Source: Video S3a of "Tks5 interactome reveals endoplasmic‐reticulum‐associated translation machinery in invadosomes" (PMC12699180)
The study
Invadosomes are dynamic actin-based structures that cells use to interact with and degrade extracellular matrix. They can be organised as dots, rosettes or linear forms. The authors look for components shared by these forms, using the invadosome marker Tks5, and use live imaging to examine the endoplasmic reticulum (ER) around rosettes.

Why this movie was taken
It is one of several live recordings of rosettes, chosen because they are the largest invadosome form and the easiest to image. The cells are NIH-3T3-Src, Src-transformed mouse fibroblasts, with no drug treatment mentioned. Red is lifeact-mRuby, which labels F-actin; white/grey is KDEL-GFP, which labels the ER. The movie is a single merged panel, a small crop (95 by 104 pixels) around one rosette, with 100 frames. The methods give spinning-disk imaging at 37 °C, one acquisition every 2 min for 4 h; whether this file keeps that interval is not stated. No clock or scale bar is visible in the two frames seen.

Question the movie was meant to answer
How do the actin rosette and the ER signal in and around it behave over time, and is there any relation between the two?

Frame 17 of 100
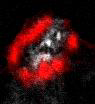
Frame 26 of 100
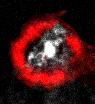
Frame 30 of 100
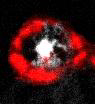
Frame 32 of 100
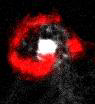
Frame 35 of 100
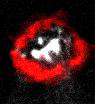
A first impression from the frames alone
F-actin ingrowths recur at a nearly regular interval from one side of the rosette. The thick sector repeatedly bulges into the core and withdraws (23, 32-34, 43, 51, 60, 74, 83, 91), usually 8-10 frames apart by the peak list in the notes. The contact with ER does not fall at a constant place along the sector, so this does not look like one fixed structure flickering. Recurrence confined to one sector suggests a locally excitable or contractile actin network biased by cell polarity. Podosome cores are known to oscillate in actin and stiffness, but a one-sided pulse of a whole rosette sector is not explained by the background. Absolute period is uncertain because the frame interval is.

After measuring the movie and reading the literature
One side of an actin ring pulses rhythmically
In one invasive actin ring out of five measured, the side facing the cell body moved into the ring eleven times, about every eight to nine frames, before the strong pulsing stopped; what drives it was not tested.

What cannot be tested comes first. There is no myosin, Arp2/3 or membrane label, no z-stack and no certain frame interval, so the cause of what follows is inferred. The regular rhythm is seen in one rosette of five measured.

Invadosome rosettes are described as growing outward, adding podosomes at the rim and losing them inside. In this rosette the band facing the cell body instead moves into the ring, thickens and goes back out, repeatedly.

The event is real. An edge tracker finds eleven inward extremes, at frames 10, 16, 23, 33, 42, 51, 59, 67, 74, 82 and 91, agreeing with the first reader and adding one. Spacing averages 8.1 frames, CV 0.15. The excursion is two to three times that of the other sides, and both edges move together (r = 0.83), so this is a band shift with thickening more than an ingrowth. It is in phase over 30-150 degrees; other parts are only weakly coupled, at a lag. Autocorrelation and interval regularity beat random surrogates, but the spectral peak does not (p = 0.12), and the sector was chosen after seeing the movie. It is a noisy cycle.

Stage motion, whole-field sharpness and outside ER lack the rhythm. Red sharpness within the crop does share it; thickening would cause that, but a local height cycle is not excluded. Saturated ER hides actin beneath it.

The file is the start of a rosette in Video S1. After about frame 115 the strong pulsing stops though the ring persists. A neighbouring rosette in the same cell jumps inward irregularly (CV 0.29), with the opposite time course, fast in and slow out, and its sidedness fails the polar test. Two others there show no clear rhythm, and the intact S3b rosette shows none. No independent movie repeats it.

My best explanation, about even odds, is a local actin oscillation, perhaps excitable: the ring sometimes opens and a free end hooks inward, and fibroblast dorsal ruffles re-fire at one place every 6 min or so and can spiral. One-sided myosin contraction, which dents rosettes before fission in this cell type, is the main rival. The ER centroid moves with the band (r = 0.65); passive pushing is inferred.

The source paper does not mention the pulsing in the passages read, and Fig. 5E plots only mean intensity for the rosette. What is left as new is the repeated, recovering, one-sided shift in one ring: a new case of a known kind.

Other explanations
(a) One-sided actomyosin contraction (about 27%). For: both edges co-move; myosin-dependent concave rosettes are known in this cell type. Against: those end in fission, median 78 min between events; here the ring recovers. Untestable without myosin.
(b) Pull or push through the cell bridge on that side (about 10%). For: the side affected; both upper rosettes quieten near frames 110-125. Against: no consistent phase between them (lag 0 r -0.08; 0.33 at lags -5 and +3; -0.55 at +7).
(c) Focus or local height cycle (about 7%). For: red sharpness of the crop peaks at lag 9. Against: whole-field sharpness and outside ER do not; one sector dominates. A local z-cycle is not excluded.
(d) Chance spacing of ordinary remodelling (about 6%). For: spectral p = 0.12, post hoc choice of sector, 1 of 5 rosettes. Against: ACF and interval-CV surrogate tests.

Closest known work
Nearest: PMC4289068 (opened), circular dorsal ruffles on fibroblasts. Same: periodic re-firing at one spot, breathing modes, spirals of 5-10 min, typical 6 min period. Differs: dorsal ruffles, not one side of a persistent invadosome ring.
PMC5765046 (opened): Src-transformed NIH3T3 rosettes dent by polarised myosin contractility, then split. Differs: no repeated recovery in the passages read.
PMC4370635 (opened): ventral rosettes expand outward as waves and vanish within minutes. Differs: no repeated inward pulse.
PMC3857171 (opened): v-Src rosettes grow by outer assembly and inner disassembly. Differs: no inward pulse in the passages read.
PMC10202956 (not opened, abstract only): podosome height oscillations and wave-like cluster dynamics.
Left as new: the repeated, recovering, one-sided inward shift in one persistent rosette.

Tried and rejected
Stage drift, whole-field focus cycle, outside-ER rhythm and repeated frames (smallest frame difference 9.4) do not explain it. Whole-ring breathing: the opposite side lacks the rhythm, though weakly coupled at a lag. Strict clock: rejected (spectral p = 0.12; rhythm lost later). Synchrony of the two upper rosettes: not supported. Sidedness of the neighbour by polar measure: not supported. Frame interval from Fig. 5E: could not be fixed. Not run: front speed, spiral test, measurement of S2 and S4.

